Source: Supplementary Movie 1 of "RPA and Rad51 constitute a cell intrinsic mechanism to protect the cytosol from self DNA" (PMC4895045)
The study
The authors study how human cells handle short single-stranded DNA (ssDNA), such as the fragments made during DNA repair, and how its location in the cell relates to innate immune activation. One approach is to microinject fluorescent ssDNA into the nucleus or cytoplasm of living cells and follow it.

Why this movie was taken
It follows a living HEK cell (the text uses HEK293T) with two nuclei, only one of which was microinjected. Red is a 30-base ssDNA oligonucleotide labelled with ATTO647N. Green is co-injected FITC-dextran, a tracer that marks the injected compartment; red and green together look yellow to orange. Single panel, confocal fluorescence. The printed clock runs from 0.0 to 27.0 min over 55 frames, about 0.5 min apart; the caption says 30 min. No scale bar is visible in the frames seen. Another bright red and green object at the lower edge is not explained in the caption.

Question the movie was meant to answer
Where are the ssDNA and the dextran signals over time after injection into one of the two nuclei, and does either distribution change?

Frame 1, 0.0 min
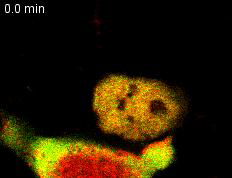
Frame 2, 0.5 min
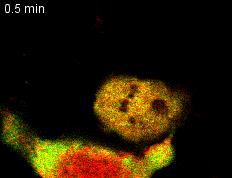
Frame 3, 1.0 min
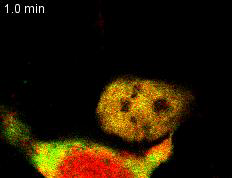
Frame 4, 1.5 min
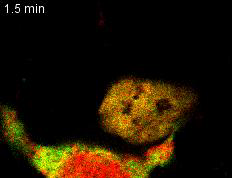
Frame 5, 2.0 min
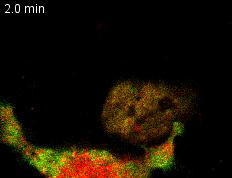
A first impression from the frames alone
Two nuclei acquire ssDNA at very different speeds, pointing to release as the slow step. Seen: the neighbour's presumed nucleus gains about a quarter in the first minute and is displayed as full by 3 min, while the second nucleus takes about 20 min to reach a faint plateau. Inference: if import works equally in both cells, import is not limiting and escape from the injected nucleus is. The pair then acts as an accidental forward and reverse transport assay in one field. A far larger cytosolic dose in the neighbour is the main alternative. Its time of injection is unknown.

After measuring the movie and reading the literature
DNA enters nuclei quickly, leaves them slowly
In one movie, a nucleus surrounded by DNA-rich cytoplasm brightened within a minute, while the second nucleus of a cell injected in its other nucleus filled slowly for the whole half hour; this fits the paper's own idea that nuclei hold on to short DNA, but does not prove it.

The movie cannot settle whether release is the slow step: doses are unmatched, the binucleate cell's cytosol is below the display floor, and import was not measured there. What it shows is one nucleus of each kind.

In the lower cell, dextran fills the cytoplasm and spares the nucleus. That nucleus really does brighten: red rises 176 to 209 in the first minute, in 4 of 4 boxes, while the injected nucleus does not. In the binucleate cell, the uninjected nucleus becomes visible after about 5 min and reaches 40 grey levels, about 22% of the injected one, by 27 min, with a dark nucleolus and almost no dextran. The contrast is real.

Both endpoints given by the first reader fail. The field loses focus in frames 4-6 and snaps back halfway down frame 7, pushing the neighbour to the display ceiling, with about half its pixels clipped. Fullness at 3 min is not shown. The second nucleus still gains about 1 level per minute from 21 to 27 min, although it has slowed from 2.0 and one of three fixed boxes is flat at the end.

The speeds alone do not locate the slow step, because the neighbour's cytosol is far richer in ssDNA. With its initial import constant, 6-12 grey levels of cytosolic signal would explain the second nucleus. A single spill cleared in 7-9 min fits badly. On rechecking, however, the neighbour's clearance time ranges from 4 to 17 min with the mask, and a spill with slow import, 18-37 min on raw signal, has exactly the form of the best fit. The spill is rejected only if import is equal. Continuing slow release remains my preferred reading at about 60%. Fragments rather than intact oligonucleotide also remain possible: in Fig. 4c, dyes from a degradable DNA duplex end up in the nucleus.

The source paper already tells this story: fast nuclear entry after cytoplasmic injection, retention after nuclear injection, leakage and uptake by the second nucleus, a retention hypothesis, and more leakage after RPA/Rad51 knockdown. Fig. 1a is the direct comparison, with the nucleus near cytosolic level at 2.5 min. A later LNA study reports minutes-scale entry, a bound nuclear pool and FRAP. What is left is rough rates from one cell each. Low interest.

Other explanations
1. Dose alone: the neighbour simply received far more cytosolic ssDNA. About 20%. For: cytosol about 200 grey levels against near black. Against: the injected nucleus does not visibly empty (ssDNA/dextran 1.53 to about 1.7), though FITC bleaching may hide loss. 
2. One-off spill at injection plus slow import. About 20%. For: identical in form to the best-fitting curve and raw slope halves. Against: needs import slower than Fig. 1a and probably than the neighbour; the start time is unknown. 
3. Import into the second nucleus genuinely slower, with or without spill. About 15%. Not measured independently; not required by the flux estimate. 
4. Shortened fragments or dye-bearing pieces, rather than the intact 30-mer, reach the second nucleus. About 20% (raised). For: in Fig. 4c, wild-type cells injected with dual-labelled dsDNA show both dyes strongly in the nucleus, and the text reports rapid nucleolytic degradation there. Against: none decisive; a single dye cannot tell. 
5. Focus, clipping or haze. Explains the 3-min plateau and apparent onset; not the first-minute gain or the 6-27 min rise. 
6. Neighbour connected to the injected cell. Under 5%: it touches, but the intervening cytosol lacks dextran and Fig. 1c outlines a binucleate cell. 
Shares overlap because several can coexist.

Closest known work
Nearest: PMC4895045 (source, opened): same movie, same fast-entry/slow-leak contrast, retention hypothesis plus RPA/Rad51 knockdown. Left as new: only rough rates in one cell each and use of the neighbour as comparator. 
PMC6344898 (passages opened): LNA oligonucleotides injected into MCF-7 cytosol enter the nucleus within minutes and remain bound; FRAP shows restricted diffusion; nuclear transport 'is not a bottleneck'; earlier single-stranded oligonucleotide reports cited. Differs: LNA, no nucleus-to-nucleus transfer. 
PMC7933600 (passages opened): strands released from endosomes go to the nucleus within minutes; heteroduplex, no release assay. 
PMC5344492 (passages opened): RNA oligonucleotides, weak relation. 
PMC2794186 could not be opened. One search for nucleus-to-nucleus transfer found nothing closer.

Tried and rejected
Censored-mean recovery of clipped neighbour red: fit sits at the ceiling (253-267), uninformative. Neighbour fill half-time: confounded by defocus in frames 4-6, refocus at 7, clipping. Dextran-normalised neighbour nuclear red: jumps with focus (1.2 to 1.47; 2.5 to 3.9). Neighbour cytosolic time constant as a precise number: withdrawn, 4 to 17 min depending on mask. Spill rejection as decisive: withdrawn, because a spill with slow import equals the best-fitting curve. Binucleate cytosol level: black level zeroed, boxes catch the moving nucleus. Second-nucleus onset: confounded by refocus. Dextran-normalised second-nucleus tau 62 min (95% 34 to unbounded): depends on FITC bleaching, not used. Duplicate frames: none. First script failed on an import.

